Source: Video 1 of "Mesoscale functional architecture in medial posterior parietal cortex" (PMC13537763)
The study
The authors use a large field-of-view two-photon microscope (Diesel2p) to record neurons in and around the posterior parietal cortex of awake, head-fixed mice doing licking-choice tasks, and ask how functions are distributed across neighbouring cortical areas.

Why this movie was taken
It is an example of the raw recordings, from mouse #1 during task performance (the caption does not say which task). Transgenic mice express the calcium sensor GCaMP6s in cortical neurons (greyscale, brighter when calcium rises); layer 2/3 of the right hemisphere is imaged through a cranial window. Left: entire field, 3 × 3 mm. Right: enlarged square portion, 0.63 × 0.63 mm, apparently the box outlined in the left panel. The opening image is an average with outlined areas: S1t and S1b (somatosensory trunk and barrel), A, AM, RL and PM (higher visual areas), V1 (primary visual) and RSC (retrosplenial). Images were registered and smoothed in time (Gaussian, SD 0.36 s). Taken at 5.5 frames per second; clock in seconds, upper left.

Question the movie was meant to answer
What does calcium activity look like across these areas, and in individual cells, while the mouse performs the task?

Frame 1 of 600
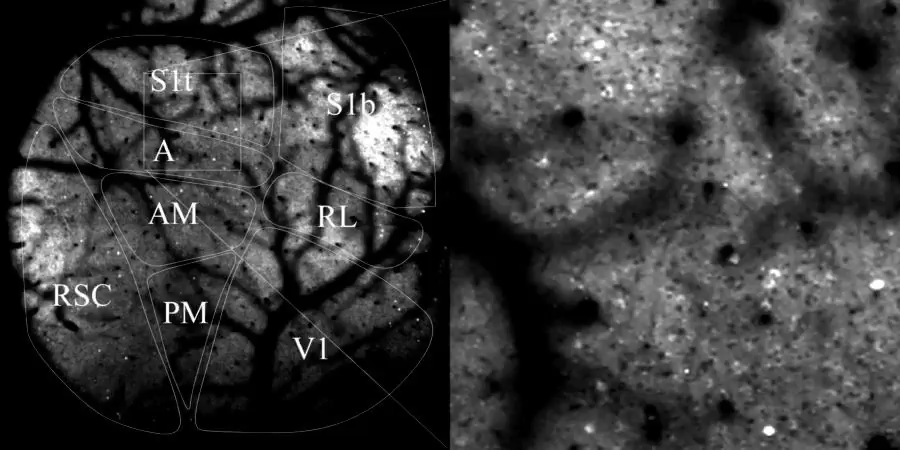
Layer 2/3 excitatory and local circuits here span somatosensory, posterior parietal, visual and retrosplenial cortex, whose neurons exchange signals through local and long-range axons. When a neuron fires, calcium enters through voltage-gated channels and binds GCaMP6s, which brightens within a few hundred milliseconds and fades over about a second or more; single spikes therefore blur into slower transients. The experiment asks how such activity is distributed across A, AM and their neighbours while the mouse senses, decides and licks.

This opening image is a time average, so it shows baseline tissue and accumulated signal, not a momentary response. Barrel cortex and the medial edge of RSC are brightest, which could reflect more activity but equally indicator expression, focal depth or window clarity. Pial vessels shadow the cortex as dark branches, while the round dark holes in the enlarged S1t/A region are probably vessels diving into the tissue. Between them, dendrites and axons form a grey neuropil haze. The many small dark spots are probably GCaMP-excluded nuclei or unlabelled cells. Scattered bright somata probably fired often or express heavily; the few uniformly filled ones may instead hold persistently high calcium or indicator in the nucleus. The coming frames should separate these possibilities.

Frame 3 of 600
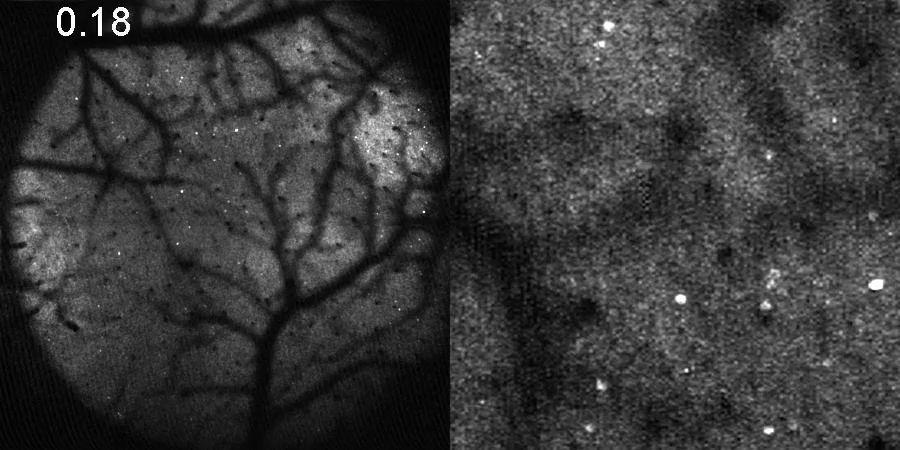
Layer 2/3 is now seen at a single moment, and firing looks sparse: in the enlarged S1t/A region a handful of somata stand far above the neuropil while most of their neighbours stay near baseline. One compact cell in the posterior half shines strongly although it was inconspicuous in the average, so it was probably caught in a calcium transient after a recent burst of spikes. It is already bright at 0.00 s, so its onset came before the recording or was spread by the temporal smoothing. Two uniformly filled cells are bright both here and in the average, which fits frequent firing as well as persistently high calcium or nuclear indicator; their signal reaches the top of the display range, so a dark nucleus could be hidden.

S1b and medial RSC remain the brightest areas without any visible surge, as expected if expression or optics set much of that difference. Over these 0.18 s no coordinated regional response appears; a few somata may be brightening slightly, but within the noise.

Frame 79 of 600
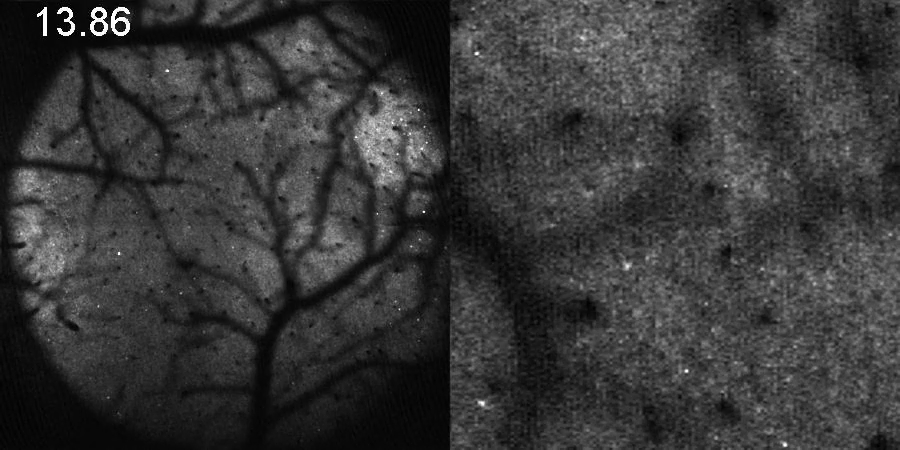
Layer 2/3 of S1t/A moves through changing groups of active neurons rather than firing as one sheet. A scattered population peaks near 1.6 s, thins to a few somata by 7.02 s, swells again at 9.36 s, hands over to a partly different set at 11.52 s, and is nearly silent by 13.86 s. Several cells active at 0.18 s, including the compact one, shine together again at 9.36 s, so they probably share an input such as a repeated task event, licking or a change in arousal; no behavioural marker says which. One neuron stays bright or keeps re-firing from about 3 to 11 s, longer than one brief GCaMP6s transient would last. The two uniformly filled cells have now faded, so they too signal transiently.

Neighbouring areas join with their own timing. Two patches of anteromedial S1b brighten by about a quarter near 2.3 s, while the intrinsically bright posterolateral S1b rises only about 11%. Medial RSC instead rises about 12% near 7.9 s, while S1t is in its lull. Such different patterns point to local neuropil activity more than a general focus shift.

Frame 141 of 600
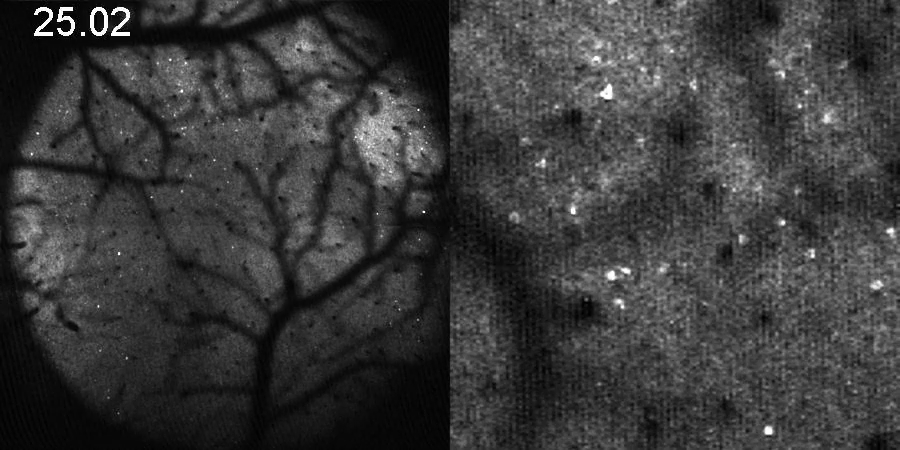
Layer 2/3 of S1t/A stays nearly silent to 15.66 s, then recruits a scattered group that peaks near 17 s and is down to a few cells by 19.44 s; a largely different set builds up through 23.22 and 25.02 s. With the earlier swells near 1.6 and 9.4 s, this hints at a recurring drive such as task trials, licking or arousal, without a fixed period so far.

Individual cells keep their own timing. One elongated cell lights at about 20 s; a neighbour about 30 µm away joins it from about 22.3 s and stays bright at 25.02 s after the first has faded. Being close therefore doesn't make them fire in lockstep. Another neuron, beside a dark vessel hole, fades between 17.64 and 21.24 s, whereas one near the posterior edge of the enlarged region stays bright from about 19 to 25 s, probably through repeated spiking.

S1b rises with these groups, by up to about 10% near 23 s, whereas medial RSC rises about 10% at 22 s, between two S1t peaks. RSC thus seems to follow another drive.

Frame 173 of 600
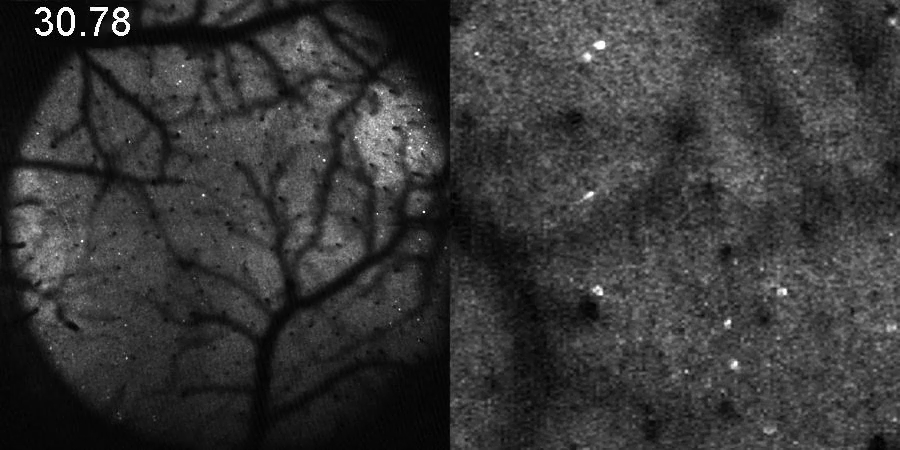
Layer 2/3 of S1t/A completes another swell: recruitment peaks near 25.6 s with many scattered somata, then falls to a handful by 27.00 s. A partly new set appears from 28.80 s and only a few cells remain bright at 30.78 s, so the network is switching ensembles rather than simply falling silent.

Functional partnership again does not follow distance. Two neurons about 170 µm apart both brighten by 25.92 s and fade between 28.80 and 29.88 s, consistent with shared input, whereas a neuron active throughout most of this interval is joined by a neighbour about 25 µm away only at 29.88 s and dims as that neighbour dominates.

The long-active posterior neuron dims at 27.00 s, rebrightens at 27.90 s, then fades to a faint ring. That rebound supports repeated spiking over slow decay, and the ring suggests GCaMP excluded from its nucleus. A slender structure lit from 28.80 s is probably a dendrite segment or an elongated soma. The 25.6 s swell stays largely in S1t, which brightens about 20% against at most 7% in S1b and no rise in medial RSC. At about 30 s, scattered AM/PM somata fire instead, as S1t fades.

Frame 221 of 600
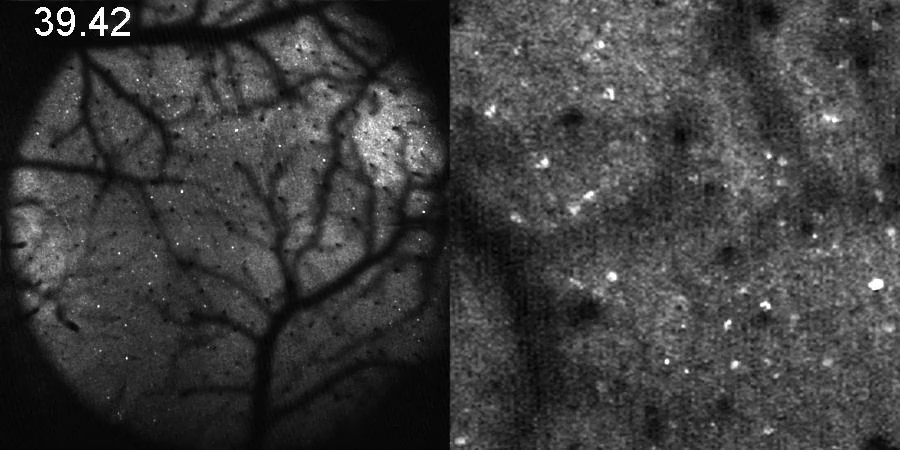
Layer 2/3 of S1t/A falls almost silent at 32.22 s, recruits many scattered somata by 33.66 s, narrows to a few by 36.54–37.98 s, then recruits widely again at 39.42 s. The first swell reassembles most of the 25.6 s ensemble, including the two neurons 170 µm apart; the second shares some cells, such as a bright one at the lateral edge of the enlarged region, but leaves that pair quiet. Ensembles therefore both recur and recombine, as expected if several drives reach overlapping sets of cells.

The neighbours about 25 µm apart hand over in reverse: one is alone at 32.22 s, both shine at 33.66 s, the other persists to 37.98 s, and the first returns by 39.42 s. Nearby cells can thus be active together without being locked together.

Barrel cortex leads the second swell. Posterolateral S1b brightens by about 38.3 s, before S1t recruits widely, and is up about 16% by 39.42 s, which could reflect whisking or whisker contact. Medial RSC had its own small rise near 34.6 s. The uneven spacing of swells fits variable trials, movement or arousal; no behavioural marker separates them.

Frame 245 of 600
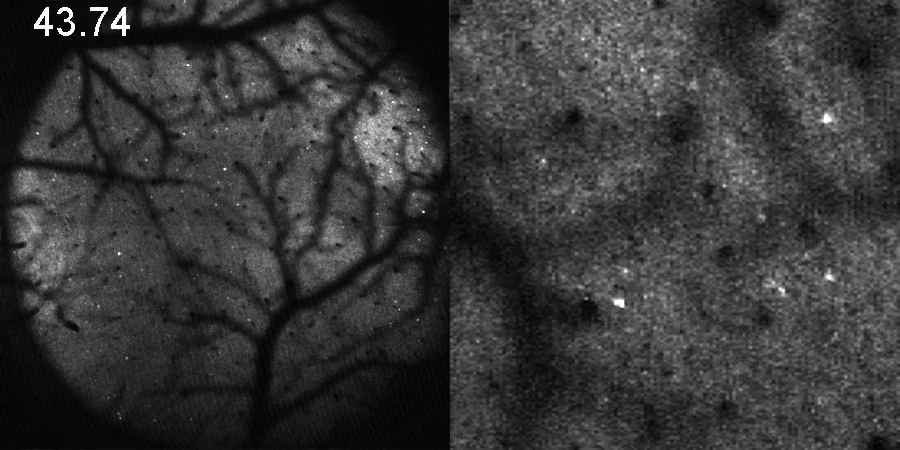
Layer 2/3 of S1t/A reaches the height of its swell at about 40.1 s, drops out in stages, and recruits a smaller second wave near 42.6 s. The first peak is shared with barrel cortex: S1b brightens by nearly a fifth, then falls back with S1t, while medial RSC hardly changes. The second wave stays mainly in S1t.

Neurons keep their own timing within this. The bright lateral cell is dimming by 41.58 s. A medial neuron peaks around 40.14–40.86 s and fades gradually to 43.74 s, and a close pair in posterior tissue lights mainly at 40.86 s. This stagger points to different spike timing after a shared drive, though variable GCaMP6s decay contributes. A neuron in the anterolateral part dims at 40.86–41.58 s and rebrightens by 42.30 s, so it probably spiked anew and belongs to both waves.

Beside a dark vessel hole, one soma fades and a different one about 35 µm away becomes bright by 43.02 s. A thin process reaching that soma appears with it and has faded by 43.74 s while the soma stays bright: probably its dendrite, clearing calcium faster because it is thin.

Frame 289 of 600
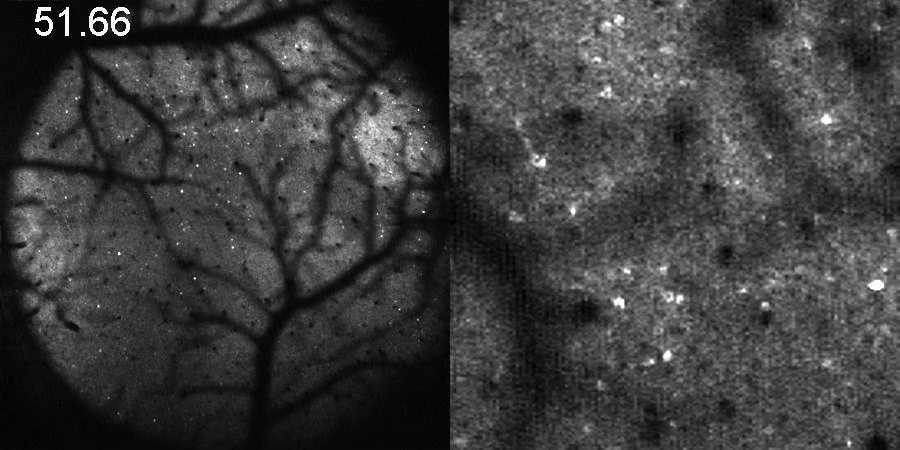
Layer 2/3 of S1t/A passes through another lull while retrosplenial cortex becomes active. Two neurons light up at 45.00 s as the last swell fades, so the decline still includes fresh firing, but almost every soma in the enlarged region is at baseline by 47.70 s. Medial RSC then brightens as a band by about 17%, peaking at 49 s, before S1t/A has recovered. That opposite timing argues for local RSC activity rather than a field-wide focus change.

S1t/A returns in stages: a few weak cells at 48.96 s, several bright ones at 50.40 s, then many at 51.66 s. S1t is then up about 21% and S1b 10–15%, while RSC has nearly returned to baseline. The order is consistent with successive phases of one event, perhaps sensory and then motor, but the movie carries no task marker. About 12 s separate this swell from the last broad peak, against 6 s before, so no fixed rhythm is evident.

The soma beside the vessel hole and an anterolateral neuron both go dark and return at 51.66 s, evidence of new spiking. The medial neuron lights with a thin process, probably its dendrite.

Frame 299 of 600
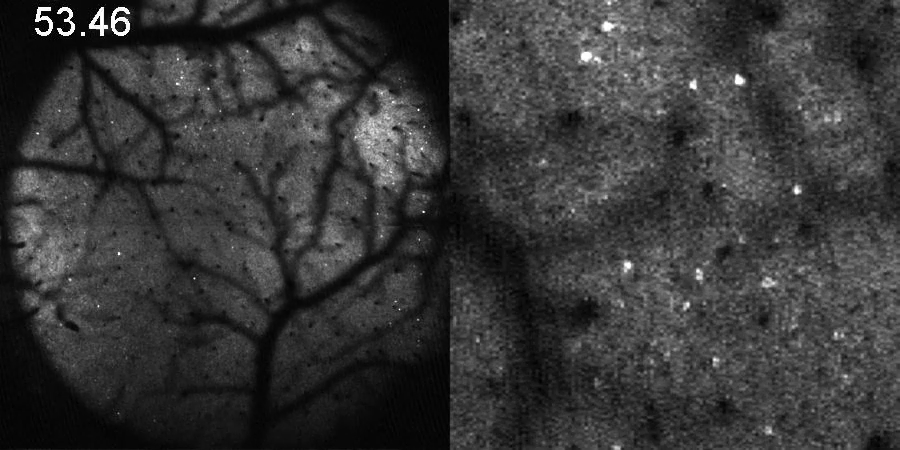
Layer 2/3 of S1t/A hands over from one ensemble to another within about 1.8 s. Two neurons roughly 65 µm apart emerge together at 52.02 s, and a third, about 170 µm farther on, follows by 52.56 s; all three stay bright at 53.46 s. These same three shone together in the swells near 25.6 and 33.7 s, and much of the surrounding pattern returns with them, so this is a standing partnership, probably through common input, rather than a chance coincidence. Meanwhile the early group shuts down: the lateral-edge neuron fades through a ring to baseline in about a second, consistent with GCaMP6s decay once spiking stops. The overlap suggests successive phases of one event, such as sensory input followed by licking, or sequential local recruitment; the movie cannot separate these.

Not every cell follows either group. One neuron already weakly active at 51.66 s peaks near 52.9 s, and another lights up only at 53.46 s. The medial soma loses its process by 52.56 s and goes dark afterwards, again consistent with a dendrite clearing calcium faster. S1b and S1t dim together as the early group ends, and medial RSC stays low.

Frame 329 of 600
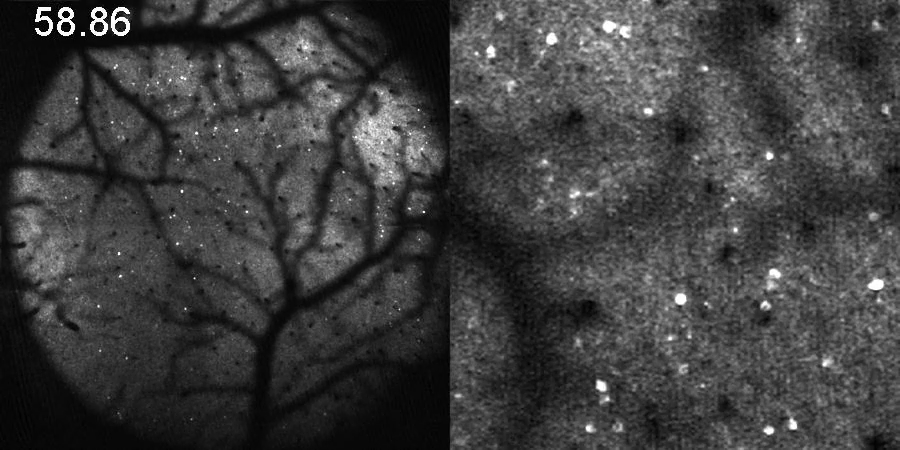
Layer 2/3 of S1t/A lets its last ensemble decay, sits almost silent, then recruits a very different broad one. The three neurons that led the last handover are dark by 55.26 s, while one in the anteromedial part fades more slowly, to about 56.16 s. By 57.06 s nearly every soma in the enlarged region is at baseline, but a small cluster posterior to barrel cortex, near RL, is brightly lit and tissue around it is brighter, so the lull is not shared by every circuit.

Recovery takes under 2 s. The lateral-edge neuron, which had fired weakly near 55.5 s, and a few others are bright by 57.96 s, and many scattered somata follow by 58.86 s, in the wider field too. This is largely the ensemble of the first swell near 1.6 s reassembled, and the three handover neurons stay dark, so S1t/A appears to hold at least two alternative populations. S1b repeats its part as well: the anteromedial patches are up about 22% and the posterolateral part about 15% by 58.86 s, while medial RSC is near baseline. The coupling across areas suggests a drive that is broad but selective in which cells it recruits.

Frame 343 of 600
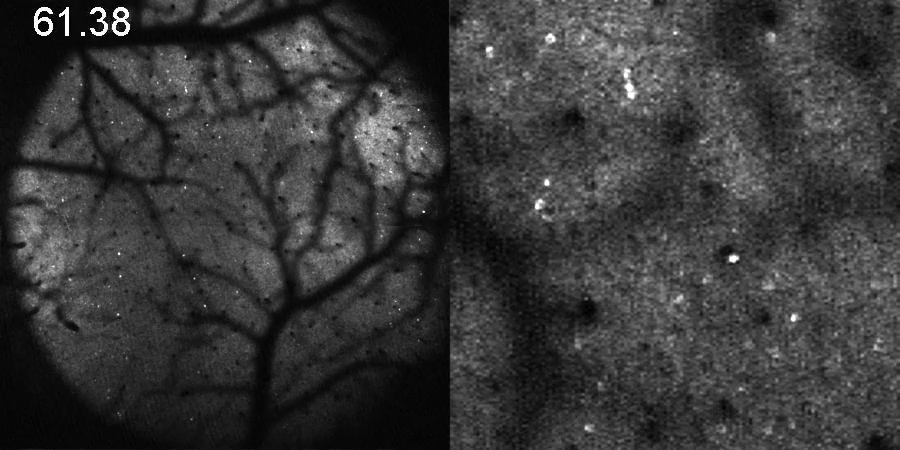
Layer 2/3 of S1t/A carries its broad ensemble to a peak near 59.5 s, then shuts it down while smaller groups fire in succession, so the decline includes fresh spiking. S1b peaks with it, its anteromedial patches up about 28%, and is fading by 61.38 s. Most of the 58.86 s somata dim after 60 s, including the lateral-edge neuron, which is nearly dark by 61.02 s.

A first relay starts before that decay is complete: two neurons about 35 µm apart light in sequence at 59.22 and 59.76 s, show ring-shaped cytoplasmic GCaMP, and have almost faded by 61.38 s. A soma against a vessel hole starts with them but stays bright, probably because it keeps spiking. A later group follows: a pair about 30 µm apart strengthens from about 60 s, and a beaded chain roughly 35 µm long appears by 61.02 s. The chain could be neighbouring somata or one cell with its dendrite.

The vessel-hole soma, one of the pair and a cell of the chain also fired just after the first swell, at about 2–6 s. A returning order, early ensemble then this group, fits successive phases of a repeated event better than chance, though local relay could contribute.

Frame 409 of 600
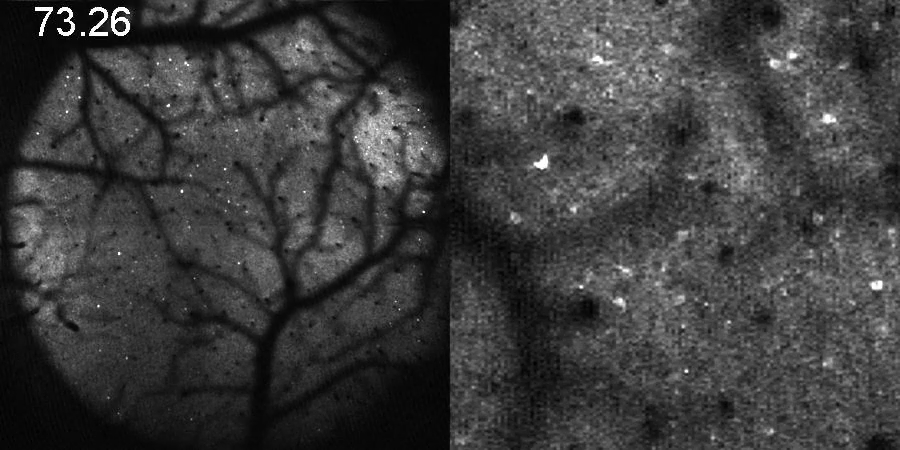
Layer 2/3 of S1t/A runs a small wave, a broad swell, a lull of several seconds and another broad swell. One soma of the beaded chain outlasts the rest to 63.36 s, when another about 30 µm away joins it, the same order in which this pair fired at 20–23 s; that favours separate neighbouring cells over one cell with its dendrite. The soma against the vessel hole is dark by 65.34 s.

The broad swell peaks near 66.2 s, S1t rising about 23% with little change in S1b or medial RSC. It resembles those at 25.6 and 33.7 s and ends the same way: the two neurons about 65 µm apart and their distant third partner shine together at 67.32 s, as at 53 s. The early ensemble and its late partners thus return as a sequence.

By 71.28 s only a few somata remain. A posterior neuron dimmed at 67.32 s and rebrightened by 69.30 s, so it probably spiked anew. From about 71.5 s many somata light across the wider field, including the medial neuron last active near 64–67 s, and by 73.26 s the posterior neuron is dark. This swell lifts S1t about 21% and S1b by up to about 10%, while RSC stays flat.

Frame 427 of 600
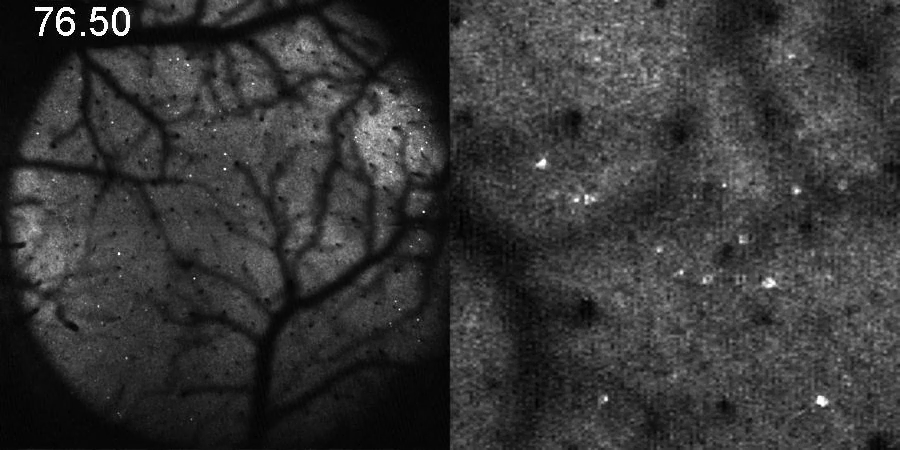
Layer 2/3 of S1t/A passes activity through at least two further groups while the broad swell decays. The lateral-edge neuron goes dark by about 74.3 s, but a soma beside a vessel hole and another roughly 100 µm away start at 73.80 s, and a third joins at 74.34 s. The third is nearly gone by 75.96 s, whereas the first holds its signal until then and drops to a faint ring by 76.50 s, so it probably spiked for longer and carries GCaMP mainly in its cytoplasm.

A second group, quiet at 74.88 s, appears by 75.42 s, including a bright soma about 70 µm from the first and several ring-shaped cells. It is large enough to form a second population peak, and the neuropil dips before it and rises with it, so it probably receives a fresh input rather than only outlasting the first. One posterolateral soma gains a thin process at 75.96 s, probably its dendrite, which is fading by 76.50 s. The medial neuron stays lit across both groups, so it is probably less selective for phase. These handovers again fit successive task events or local relay.

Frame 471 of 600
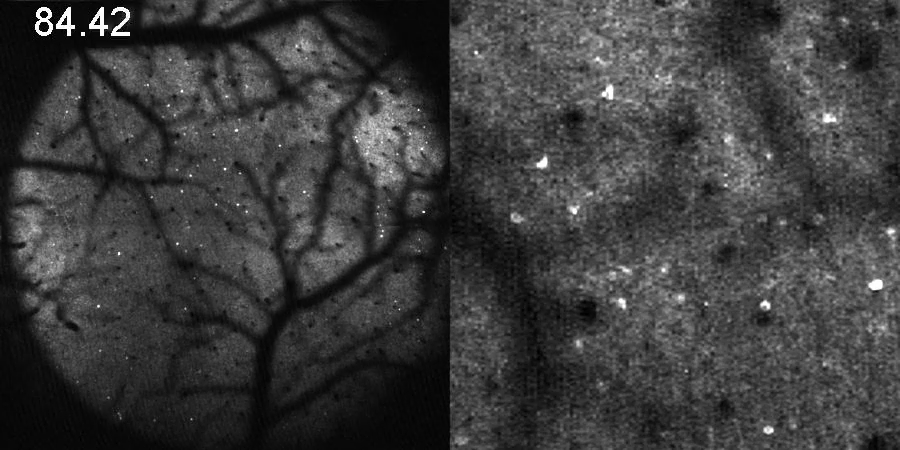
Layer 2/3 of S1t/A ends the last relay, stays almost silent for several seconds, then rebuilds a broad ensemble from a few early neurons. By 77.76 s the medial neuron is nearly dark and the posterolateral soma has faded, but one ring-shaped cell brightens as its bright neighbour about 40 µm away dims, so the decline again includes fresh spiking. From 79.20 s almost every soma in the enlarged region is at baseline, while a few cells near barrel cortex remain lit.

The lull is local. Medial RSC brightens about 13% at 81.5 s and posterolateral S1b about 7%, just when S1t is at its dimmest; RSC is back at baseline as S1t climbs to about 17% by 84.42 s. RSC activity also came before the 51.7 s swell, so the two areas may serve successive phases of one event.

The posterior neuron fires first in S1t/A, by 81.72 s, and stays bright. The lateral-edge neuron, faint then, is strong by 83.16 s, when an anterior ring-shaped cell is rising. By 84.42 s many somata join across the wider field, including the medial neuron. Early firing could reflect lower threshold or preference for an earlier task phase.

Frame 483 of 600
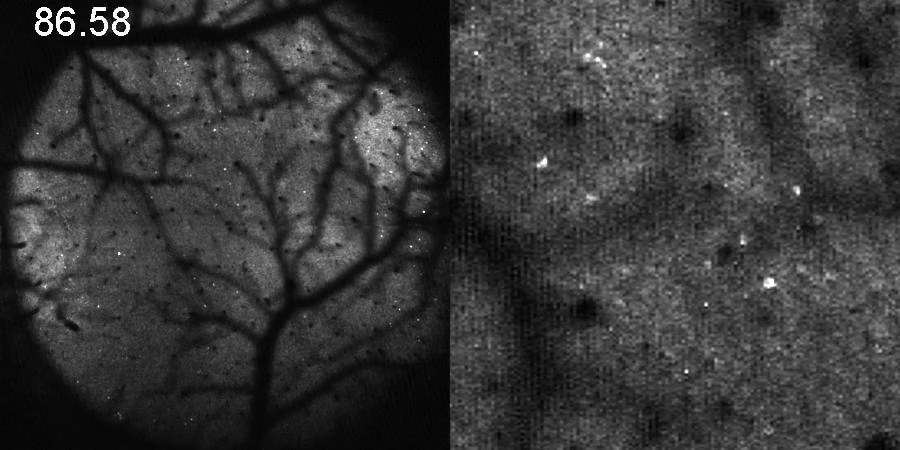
Layer 2/3 of S1t/A peaks at about 85.1 s and within another second has handed its broad ensemble to a smaller group. Among the early cells, the posterior neuron and a soma near a vessel hole are largely gone by 85.14 s; the lateral-edge neuron lasts until then and has almost faded by 85.86 s. The later group starts before that decline: by 84.78 s a beaded chain, a soma beside a vessel hole and another about 70 µm from it are faint, and all three are strong by 85.14 s, when a further soma about 100 µm from the hole appears.

The vessel-side soma and its two partners are those of the relay at 73.8–76 s, now returning after another swell. The chain is not the one seen at 61 s, which lay about 60 µm away; it includes cells that fired with the swells near 25.6, 33.7, 52 and 66–67 s. Different mixtures of the same neurons therefore follow successive swells, which fits repeated task phases with variable input, though local relay could contribute. The medial neuron again spans both groups. By 86.58 s the chain and the vessel-side soma are dimming while the bright one 70 µm away holds on, and S1t as a whole has faded.

